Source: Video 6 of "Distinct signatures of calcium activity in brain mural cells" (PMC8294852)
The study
The authors use two-photon microscopy in the somatosensory cortex of adult mice, and in acute brain slices, to record calcium in the mural cells of blood vessels (smooth muscle cells and pericytes), and test how vasoactive drugs, neuronal activity and other stimuli affect it.

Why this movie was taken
It belongs to the in vivo experiment on neuronal activation. Pdgfrb-CreERT2 mice express the calcium sensor GCaMP6s in mural cells (green, brighter when calcium rises); some astrocytes may also express it. Blood plasma is labelled with Texas Red dextran (red). Nearby neurons were transduced by AAV with the activating receptor hM3D(Gq)-mCherry and are stimulated with clozapine (30 µg/kg), injected into the tail vein during acquisition; the injection time is not given. Single merged panel; white arrows point to capillary pericytes. Mice were probably under isoflurane; the caption does not say. Recorded at 11.84 Hz, played at 45 fps; the printed clock runs 00:00 to 02:14 (apparently min:s). Scale bar 10 µm.

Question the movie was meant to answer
Does calcium in capillary pericytes change when nearby neurons are chemogenetically stimulated, and if so how, when and in which cells?

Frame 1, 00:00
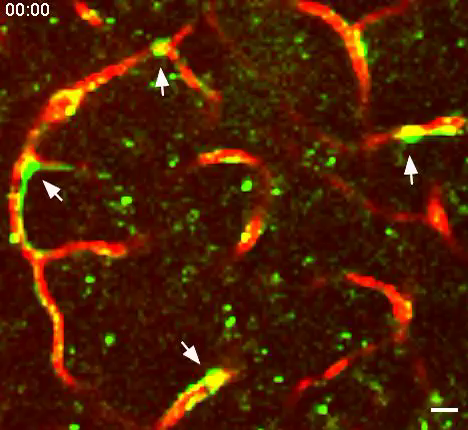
Capillaries thread through the mouse cortex, and pericytes sit on their walls, each with a bulging soma and thin processes running along the endothelium. Texas Red fills the plasma, so these narrow, branching segments are perfused lumens entering and leaving the imaged plane. GCaMP6s reports pericyte calcium, which in other work reflects entry through voltage-gated and other channels plus release from stores, and fluctuates spontaneously at rest.

Clozapine should activate hM3D(Gq) in nearby neurons and raise their excitability. Active neurons release potassium and other mediators that could hyperpolarize mural cells and lower their calcium, whereas constricting transmitters could raise it. The experiment asks which effect dominates in capillary pericytes.

At the start, presumably before clozapine acts, all four marked pericytes have clear GCaMP6s signal in their somata. Two sit at branch points, and one of these extends a bright process along a thin side branch and another along the main capillary. This suggests appreciable resting calcium, but one frame cannot separate calcium from sensor expression or catch a passing transient. The small puncta away from vessels may be autofluorescent granules or fine astrocyte processes. No transduced neuron is clearly recognizable; mCherry probably overlaps the plasma channel, so neuronal activity must be inferred.

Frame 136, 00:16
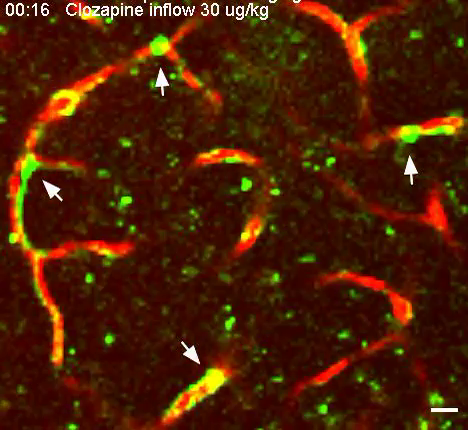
The capillary pericytes are still in their resting state. The on-screen label announcing clozapine inflow appears only now, so the preceding 16 s serve as the pre-drug baseline, and any neuronal effect still has to wait for the drug to reach the brain and engage hM3D(Gq).

All four marked somata keep a clear GCaMP6s signal, with no sustained rise or fall, but the signal waxes and wanes over several seconds, partly in step between cells. Processes show it best. In the pericyte at the left-hand branch point, the process along the thin side branch dims within about 3 s, then returns to its starting brightness around 00:07, 00:12 and 00:15. Near 00:10 its process along the main capillary fades too, as does unmarked mural signal on the short central capillary, and both recover by 00:12 while the left-hand soma changes little. Spontaneous calcium fluctuation, loosely shared between mural cells, could explain this. Slight axial motion may contribute, although the puncta away from vessels do not brighten and dim with the pericytes.

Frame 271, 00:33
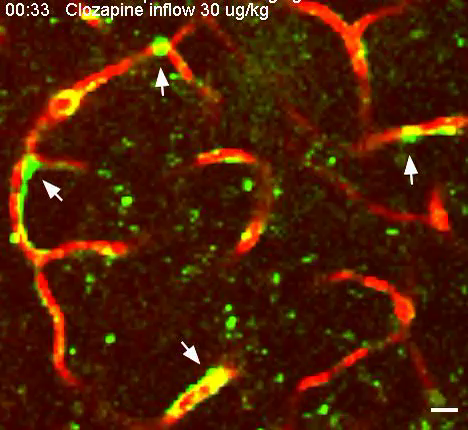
The capillary pericytes have not yet shown a sustained calcium response about 17 s after the inflow label appeared, but they share a brief dip soon after it. Between 00:18 and 00:22 the upper branch-point soma dims first, lowest at 00:19, and the right-hand soma falls to about half its brightness at 00:20. The left-hand soma and both its processes lose about a quarter or more at the same time, while the lower soma dips only slightly. All are largely restored by 00:23–00:24, and the left-hand and right-hand cells dip again more weakly around 00:25–00:28. This resembles the loosely shared fluctuation of the resting period, somewhat exaggerated, more than a neuron-driven fall, and the tissue hardly moves meanwhile. The lack of a lasting response fits a drug that must still cross into the tissue and act through Gq signalling in neurons, although a weak early effect cannot be excluded.

Blood keeps flowing: dark gaps in the plasma of the curved lower-right capillary change position and at times fill in, probably as red cells, which exclude dextran, pass through. No marked lumen clearly widens or narrows, so neither pericyte calcium nor capillary calibre has left its resting range.

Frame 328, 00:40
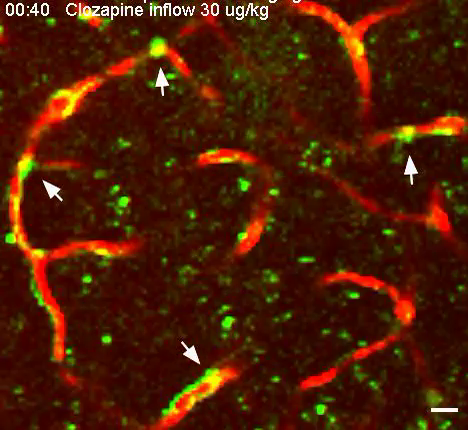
The capillary pericytes hold their resting calcium until 00:39, about 23 s after the inflow label appeared. Then three of the four dim together within about a second. In the left-hand branch-point pericyte, the soma and the process along the main capillary lose signal. The right-hand soma shrinks to a fainter spot, and the lower cell keeps GCaMP6s mainly along one edge of its capillary. The upper branch-point soma stays bright.

A shared drop is what neuron-driven hyperpolarization with reduced calcium entry would predict, but the tissue also shifts slightly at 00:40. Puncta away from vessels move together, some vanish and others appear, and several lumens change outline, so a change in focal plane could explain much of the dimming. It counts as a calcium fall only if it persists once the tissue settles.

Shifting gaps in the plasma show that the lower-right capillary remains perfused, and no marked capillary clearly dilates.

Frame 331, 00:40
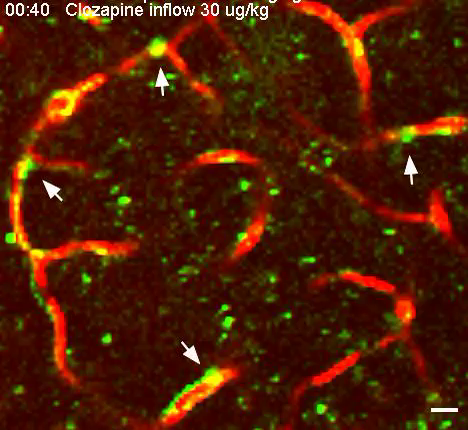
The left-hand pericyte loses more GCaMP6s signal within half a second, its soma fading by about a quarter and thinning to a narrow patch beside its capillary. The lower soma dims a little further and keeps signal mainly along one side of its capillary, while the right-hand soma holds its reduced level. The upper branch-point soma looks only slightly smaller, within its earlier flicker.

The tissue has not settled. It is now displaced sideways by about 0.7 µm, faint lumens beside the upper soma and below the lower-right junction become clearer together, and many puncta away from vessels change or vanish. GCaMP6s normally decays too slowly for so abrupt a loss, so a focal shift probably explains most of it better than capillaries opening or calcium falling.

Blood keeps moving: a plasma gap opens in the capillary below the left-hand lower branch point, and another near the lower-right junction, where the lumen had been nearly continuous. Red cells excluding dextran are the likely cause, rather than local constriction by pericytes.

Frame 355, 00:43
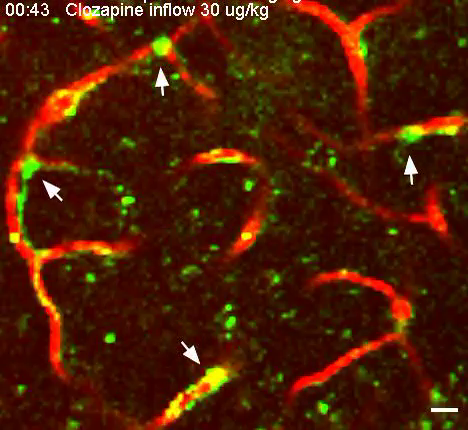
The capillary pericytes regain most of their GCaMP6s signal within about 3 s, so the shared dimming near 00:40 was not itself the start of a sustained fall. The right-hand soma is fuller by 00:42, the lower cell's signal spreads across its capillary again by 00:43, and the upper one is as bright as before. The left-hand cell lags: its process along the main capillary returns first, and its soma only near 00:43, not quite to its former level.

The tissue does not return with them. It stays displaced for most of this interval, and the altered set of puncta away from vessels remains, so the recovery is not simply a return to the earlier focal plane. A brief calcium dip and rebound shared by several cells, like the one near 00:20 but overlaid by the shift, is therefore a fair alternative. About 27 s after the inflow label, no lasting response is evident.

Red cells keep moving through the lower-right capillary: plasma gaps appear at new places in successive views, and by 00:43 its lower limb is nearly continuous. Such rapid filling argues against local pericyte constriction as the cause of the gaps, and no marked capillary clearly changes calibre.

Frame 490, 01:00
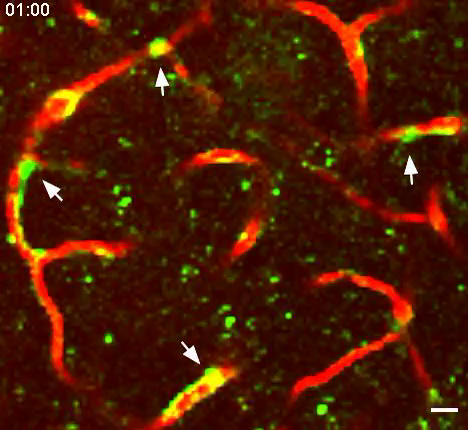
The capillary pericytes stay active but, on average, slightly below their earlier level about 44 s after the inflow label appeared. The left-hand soma runs at about four-fifths of its brightness just before 00:40, with smaller losses in the other three and in several processes. This could be the first weak effect of neuronal activation, yet it follows the tissue displacement at 00:40, so a changed focal plane is at least as likely. The cells still fluctuate partly together: the left-hand and right-hand somata, their processes and the lower cell all dip around 00:50–00:51 and recover by 00:52–00:53, while the upper soma varies more on its own. By 01:00 all four somata are still clearly visible and none has fallen further.

The inflow label is gone by 00:46, but this alone does not tell us when clozapine reached the neurons.

Flow continues through the lower-right junction: plasma gaps appear in its lower limb at 00:46 and 00:52, and the limb is nearly continuous at 01:00. The thin descending branch slowly becomes clearer, probably through focal drift with changing red-cell traffic on top. No marked capillary clearly dilates or constricts.

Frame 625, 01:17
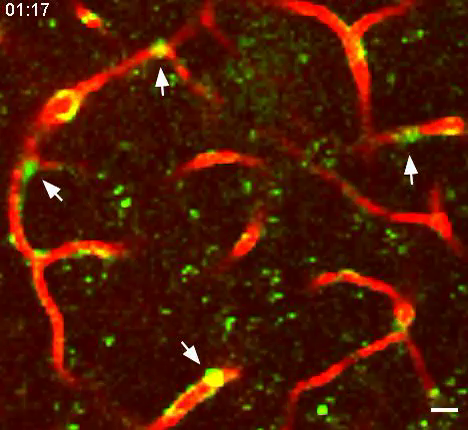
The capillary pericytes now show a calcium decline beyond their usual flicker, about a minute after the inflow label appeared, though it is partial and still punctuated by rebounds. The left-hand soma dims steadily from about 01:04, and its process along the main capillary fades and partly recovers on its own schedule. The upper branch-point soma is bright until 01:03 and weakens from 01:09, and the right-hand soma dips at 01:06 but is bright again at 01:09. At 01:13–01:14 all three reach a common low, at roughly half or less of their starting brightness, and all three partly recover by 01:16. The lower soma stays bright, but its process loses signal gradually, as do the right-hand cell's process and unmarked mural signal on the central capillary.

A gradual decline with a shared trough differs from the abrupt dimming at 00:40, and the tissue does not jump here. Slow focal drift continues, however, with puncta away from vessels being steadily replaced by others, so focus may account for part of the loss. Neuronal signals such as potassium could be lowering pericyte calcium, but no neuronal or membrane step is seen here.

Plasma gaps still appear in the lower-right limb, consistent with red-cell flow, and no marked capillary clearly dilates.

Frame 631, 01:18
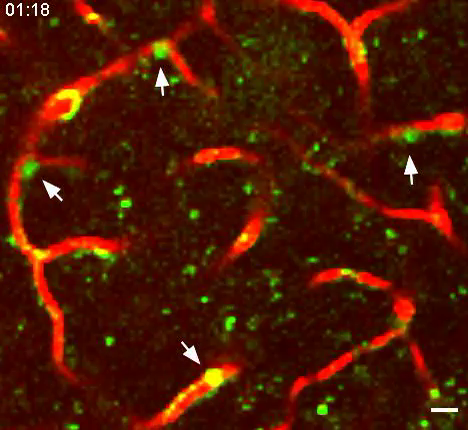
The capillary pericytes stay in the reduced calcium state reached by 01:17, with no further step in this fraction of a second. The left-hand, upper and right-hand somata remain visible but weak, varying only within frame-to-frame flicker, while the lower soma keeps its strong GCaMP6s signal. GCaMP6s decays slowly, over roughly a second in other work, so so short an interval can neither confirm nor reject the decline. The cells are still not responding uniformly.

What does change this fast is red-cell traffic. In the curved lower-right capillary, the plasma column breaks just before the round junction and along the lower limb, with the gaps rearranging from frame to frame. Red cells passing in single file and excluding dextran explain this far better than pericytes, whose constrictions take seconds in other studies.

Diffuse, flickering GCaMP6s signal between the upper capillaries may come from an astrocyte, but nothing here identifies the cell.

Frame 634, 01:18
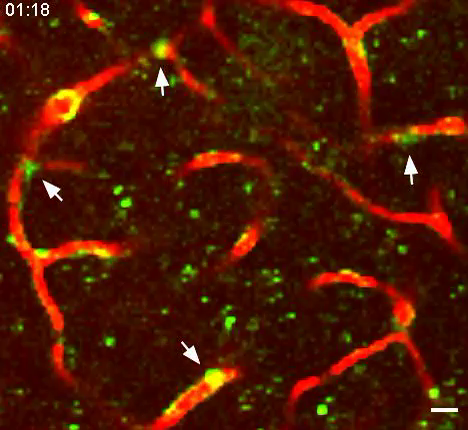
The capillary pericytes stay in their low calcium state, with no new step in this fraction of a second. The left-hand, upper and right-hand somata remain weak, and the right-hand one looks a little flatter, while the lower soma keeps its strong GCaMP6s signal. These differences are within frame-to-frame flicker, so the interval neither strengthens nor weakens the case for a neuron-driven decline.

Red-cell traffic again accounts for most of the fast change. At the lower-right junction, plasma refills the breaks beside the round segment and at the top of the thin descending branch. Meanwhile, plasma disappears from the capillary just before the upper pericyte, and a gap opens in the limb descending from the left-hand lower branch point. Gaps opening in some capillaries as others fill fit passing red cells. The upper gap lies beside a pericyte, but it appeared too fast for constriction and that cell shows no calcium rise; a slight focal shift could contribute.

Diffuse GCaMP6s signal between the upper capillaries is stronger again, possibly from an astrocyte.

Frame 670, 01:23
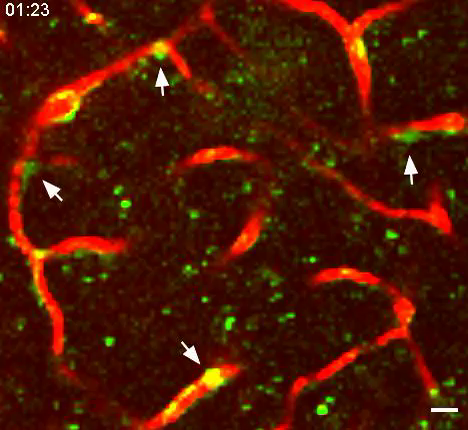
The capillary pericytes remain mostly in their lower calcium state, about 67 s after the inflow label appeared, but they still fluctuate. The upper soma dips at 01:20 and partly recovers by 01:22, the right-hand soma brightens briefly around 01:21, and the left-hand soma strengthens slightly before fading by 01:23. The lower soma keeps strong GCaMP6s signal throughout. A neuron-driven decrease thus remains possible, but it has neither silenced these cells nor affected them equally. The tissue stays still in this interval, so these changes are mostly the cells' own, and the latest fading is no larger than the fluctuations before it.

The gap beside the upper pericyte has refilled by 01:20, supporting red-cell passage rather than constriction. Gaps also keep rearranging in the lower-right limb, and no marked capillary clearly dilates.

Within the diffuse GCaMP6s signal between the upper capillaries, a small brighter patch appears from about 01:20 near the end of the upper side branch. It could be a local astrocyte calcium rise, but nothing here identifies the cell.

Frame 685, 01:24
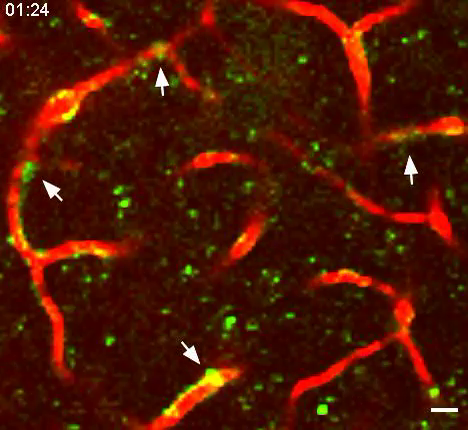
The upper pericyte dips again, losing about half its GCaMP6s signal over roughly a second up to 01:24 and then flickering at that lower level. The right-hand soma fades more gradually and ends as a thin strip along its capillary. Vessels and puncta stay in place, and a fall over a second is within what GCaMP6s can follow, so a fluctuation of calcium on top of the lower state fits better than a tissue shift, though the fastest flicker is partly noise. The left-hand soma becomes a little clearer and the lower soma stays bright, so there is still no uniform response. The slower decline since about 01:09 remains the better candidate for a neuron-driven effect.

Red-cell traffic explains the lumen changes at the lower-right junction: plasma fills the breaks in the lower limb, and the thin descending branch becomes fuller by 01:24. A brief gap also crosses the side branch beside the upper pericyte and refills, too quickly for constriction. No marked capillary clearly dilates. The possible astrocyte signal between the upper capillaries persists.

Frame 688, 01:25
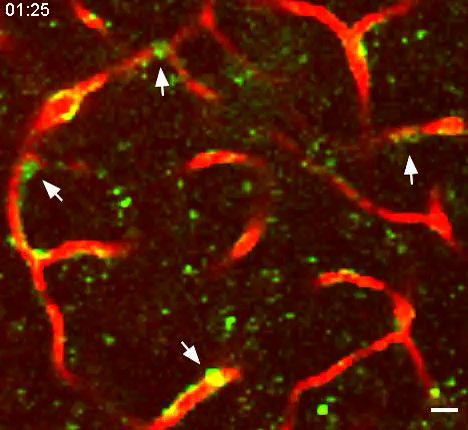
The capillary pericytes stay in their lower calcium state, with no new shared step in this fraction of a second. The right-hand soma regains a little thickness and the upper one stands out more clearly, partly because less plasma signal surrounds it. Such small reversals in still tissue are ordinary flicker and show that these cells have not settled at a fixed low level. The left-hand soma stays weak. The lower soma remains the strongest and looks rounder and fuller, but this is within its flicker, so the cells still differ.

Red-cell traffic explains most of the change. The gap before the lower-right junction fills and reopens, a break shows at a new place in the lower limb, and plasma thins between the left-hand and upper pericytes and below the left-hand branch point. These rearrangements are too fast for constriction, and too fast to follow any one red cell. The thin side branch at the left-hand soma fills briefly and fades, probably through flow.

A small brighter focus remains within the possible astrocyte signal between the upper capillaries.

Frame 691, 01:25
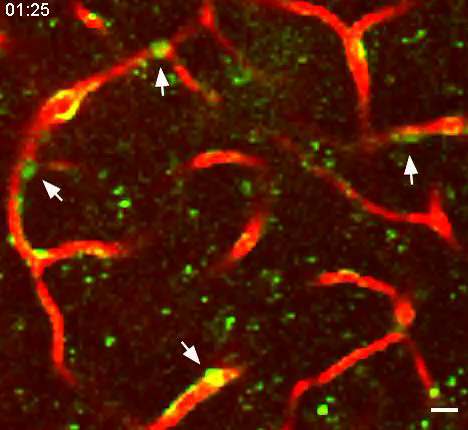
The capillary pericytes remain in their lower calcium state, with no shared step in this fraction of a second. The upper soma looks a little fuller, the left-hand soma smaller, and the right-hand soma remains a faint strip beneath its capillary. The lower soma keeps strong GCaMP6s signal, though it is less rounded than a moment ago. These opposite, small differences are within flicker, so they neither support nor weaken a neuron-driven decline.

Red-cell passage is again the quickest process. At the lower-right junction, the plasma column breaks just below the round segment and thins at the top of the descending branch, while the lower limb fills and a new break appears farther along it. Faint GCaMP6s signal at the junction gap probably marks an unlabelled mural process, but it does not brighten as the gap opens, and the change is too fast for constriction. Plasma also refills beside the upper and right-hand pericytes.

The possible astrocyte signal between the upper capillaries keeps a compact brighter focus, locally stronger than before 01:20, while the diffuse signal around it is unchanged.

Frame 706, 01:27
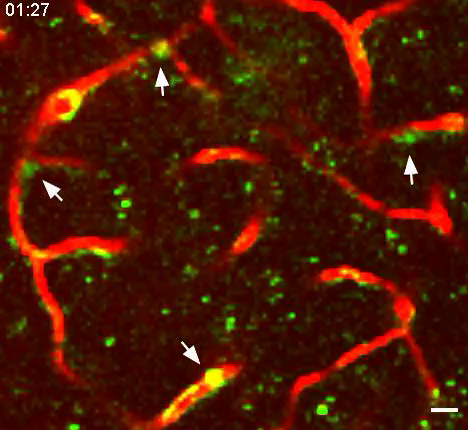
Two of the pericytes in the lower calcium state rebound briefly, so they remain active rather than silenced. The upper and right-hand somata brighten together over about a second, peak at 01:26 and fade again by 01:27; the right-hand one swells from a faint strip to a compact, brighter patch and then loses most of that gain. Nothing else in the tissue moves, so a short calcium transient shared by the two cells is the likely cause. The left-hand soma stays weak and the lower one strong. There is still no uniform response, and any neuron-driven decline is partial.

Red cells continue to pass through the lower-right junction. Plasma bridges the break below the round segment, a gap opens just upstream, and the thin descending branch fills, breaks and refills within about a second. This rapid reversal argues against pericyte constriction, and no marked capillary clearly dilates.

The compact focus in the possible astrocyte signal stays locally brighter than it was before 01:20.

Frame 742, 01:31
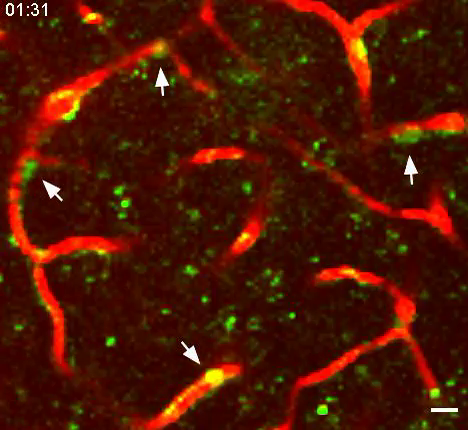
The capillary pericytes remain in a partial, uneven low-calcium state about 75 s after the inflow label appeared. The upper soma weakens by 01:29, partly recovers and ends dimmer than at 01:27, while the left-hand soma becomes clearer from 01:30. The right-hand soma nearly disappears at 01:28, returns by 01:29, and is broad but pale at 01:31. The lower soma stays bright, although its process loses some GCaMP6s signal. Opposite changes in neighbouring cells suggest that local fluctuations continue on top of any neuron-driven hyperpolarization, with small focal shifts probably adding to the fastest ones.

Red cells keep the network perfused: a gap upstream of the lower-right junction opens at 01:28 and closes by 01:30, when the top of the descending branch breaks before refilling at 01:31. Faint GCaMP6s signal beneath the round segment shows more clearly at 01:31 with the branch full, so it is not tracking a constriction. No marked capillary clearly dilates.

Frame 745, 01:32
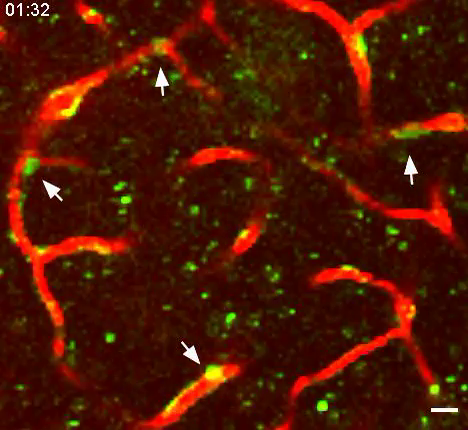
The capillary pericytes remain in their partial, uneven low-calcium state, and what changes in this fraction of a second is mainly the tissue, which jumps by just under 1 µm. The right-hand soma flattens from a broad, pale patch to a thin strip, the left-hand soma becomes more compact, the upper one stays weak and the lower one bright. GCaMP6s decays too slowly for the right-hand change of shape to be mainly a calcium fall. Lumens and puncta move together at the same moment, so the displacement is the likelier cause, and may also explain the spot newly visible beside the round segment at the lower-right junction. Any further dimming right after this jump has to be read with caution.

Red cells account for the fastest lumen changes: a gap opens in the lower limb just past that junction and refills almost at once, while another appears near the end of the limb descending from the left-hand lower branch point. Neither fits slow pericyte constriction.

The possible astrocyte signal between the upper capillaries spreads slightly.

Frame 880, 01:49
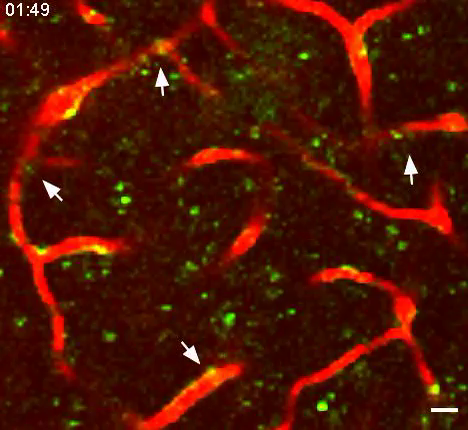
The capillary pericytes now enter a shared low-calcium state, the clearest candidate so far for a response to neuronal activation. The left-hand and right-hand somata fade from 01:33 and almost disappear by 01:37. The lower soma, the strongest until now, dips at 01:33, recovers at 01:35–01:36, then drops by about a third by 01:38, and by 01:40 keeps mainly a thin edge of GCaMP6s signal. The upper soma stays weak, with brief partial rebounds at 01:36 and 01:47, and all four are low at 01:49.

The first of these losses follow the tissue jump at 01:32, which has changed many of the visible puncta, so focus probably exaggerates them. The lower cell's fall comes about 5 s later without a new jump, and the left-hand process has faded along a main capillary whose lumen stays equally sharp, so focus alone is an unlikely explanation. Unmarked mural signal around the widened upper-left segment falls as well, and on the upper-right branch only towards 01:49. Neuronal potassium or other signals may be lowering calcium entry, but no step is visible and a direct clozapine effect is not excluded.

The possible astrocyte signal surges at 01:36–01:39, about threefold at its centre, and is spent by 01:45, so calcium is not falling everywhere. Perfusion continues without clear dilation.

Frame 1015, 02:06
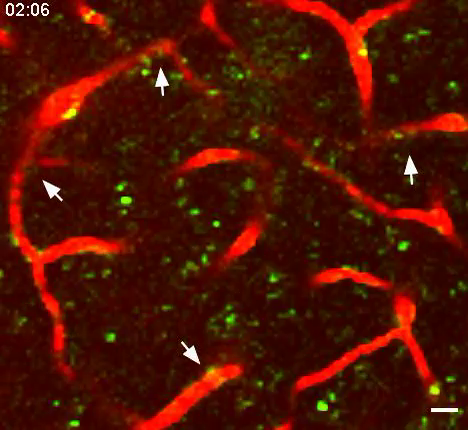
The capillary pericytes stay in their low-calcium state to 02:06, about 110 s after the inflow label appeared, so this is a sustained decline rather than a brief dip. The left-hand soma remains almost invisible. The right-hand one is a faint strip apart from a rebound at 01:50–01:53, when it roughly doubles. The upper soma shows a small, pale patch at 02:00, then nearly vanishes by 02:06, and the lower cell's GCaMP6s signal retreats from its capillary edge to a patch near the soma. These rebounds suggest that some calcium entry or store release continues.

The tissue is steadier now, with the same puncta visible almost throughout, and yet the upper and lower cells go on losing signal, which supports a real calcium decrease more strongly than the earlier losses. The puncta also stay bright, making bleaching alone unlikely. Unmarked mural cells differ: signal on the left-hand lower side branch persists to 02:00 and is weaker by 02:06, while on the curved lower-right capillary it changes little. Neuronal activity may be holding pericyte calcium down, but this remains inferred.

Red cells still pass: the descending branch thins at 02:00 and refills by 02:03. Lower calcium should relax contractile pericytes, yet no marked capillary clearly dilates.

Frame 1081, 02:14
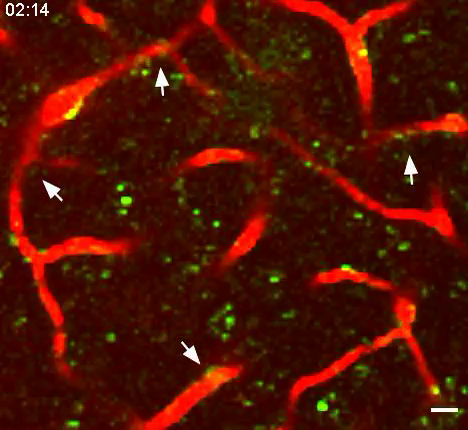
The capillary pericytes end the recording still in their low-calcium state, about 118 s after the inflow label appeared. The left-hand soma stays almost invisible, the upper and right-hand cells keep only faint traces of GCaMP6s, and the lower one a small patch on its capillary, at about a third of its starting brightness. A limb joining the upper branch point to a neighbouring vessel reappears by 02:10, through focus or flow, yet the soma there does not recover, so defocus alone explains its loss less well.

Unmarked mural cells still differ. Signal on the left-hand lower side branch declines further, while the curved lower-right capillary keeps its small fluctuating signal to the end. The possible astrocyte signal has faded to a dim haze, below its level at the start.

Red cells still pass: the descending branch breaks at 02:12 and refills by 02:14, and no marked capillary clearly dilates. The movie thus supports a staggered, sustained loss of pericyte GCaMP6s signal after clozapine, most simply a calcium decrease. Focal drift enlarges it by an unknown amount, and without a control or visible neuronal activity it cannot prove the cause or the mechanism.

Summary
Capillary pericytes sit on perfused lumens and hold resting calcium, reported by GCaMP6s. Clozapine should excite hM3D(Gq) neurons, whose potassium or other signals could alter pericyte calcium. At rest the four marked cells fluctuate partly together, with shared dips near 00:20, 00:40 and 00:50 that largely reversed; the 00:40 dip coincided with a tissue displacement. From about 00:44 the left-hand and right-hand somata ran at about four-fifths of their starting level. By 01:13–01:14 the upper, left-hand and right-hand somata reached a common low at half or less, then partly rebounded. The lower soma stayed bright past 01:32. After a tissue jump of just under 1 µm at 01:32 the left-hand and right-hand somata almost disappeared; the lower one fell at 01:37–01:38 without a further jump, and all four stayed low to 02:14. In other work, whisker stimulation lowers calcium in thin-strand pericytes (PMC12491807). Hyperpolarization with less voltage-gated entry is one possible route, but in brain slices mid-capillary pericyte calcium signals depended mainly on Orai channels and were largely independent of voltage-gated ones (PMC10164186), so the mechanism is open. Red cells kept passing, and dilation was not clear.

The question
Capillary pericyte calcium probably decreases after clozapine; the movie only partly answers whether neurons cause it. All four marked cells are bright at 00:00 and 00:43. At 01:23–01:27 three are reduced while the lower soma is still strong, and at 02:14 only traces remain, about a tenth to a third of the starting brightness. The clear decline begins about 50–60 s after the label appears near 00:16, but the somata saturate the display at first, so an earlier start could be hidden. Focal drift is substantial: about three-quarters of the puncta visible at the start are still there at 00:35, half by 00:55, and a third after 01:34. Three observations favour a real decrease: the left-hand process fades beside a lumen that stays sharp, the upper and lower cells keep declining after 01:40 in a nearly steady plane, and puncta stay as bright as before, which argues against bleaching. In the study's drug-free recording of a capillary pericyte (Video 3), the soma shows no sustained decline over 88 s. Neuronal activity is not visible, and without a receptor-free clozapine control direct drug effects remain possible; in rats, systemic doses of 50–100 µg/kg already alter behaviour (PMC6102325).

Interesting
1. The lower soma stays bright about half a minute longer than the other three, yet its own process dims with theirs from about 01:00. The cell is therefore probably not unresponsive; its process may respond first, or display saturation may hide the early fall in the soma. The soma delay is fairly certain, its cause unknown. Unsaturated volumetric imaging, with hM3D-mCherry neurons mapped around each pericyte, would test this.

2. Several lumens look wider by 02:14: about 6.5 against 5.9 µm at the lower pericyte and 10.4 against 8.9 µm in the widened upper-left segment, while others hold steady. The widening of unmarked branches starts by about 00:33, before the clear calcium fall, and progresses with the focal drift, so it is probably mostly a changing optical section. Slight relaxation is possible, with low confidence. Volumetric diameter measurements with longer recording would decide.

3. Diffuse signal between the upper capillaries gains a small bright focus from 01:20, then surges about threefold at 01:36–01:39, as the pericytes fade, and is spent by 01:45. If astrocytic, it could reflect a Gq or transmitter response to active neurons, and perhaps a relay to vessels; the coincidence occurs once, a few seconds after the tissue jump. Confidence in the surge is high, in the cell's identity low. An astrocyte-specific calcium sensor, with astrocyte calcium buffering, would test this.

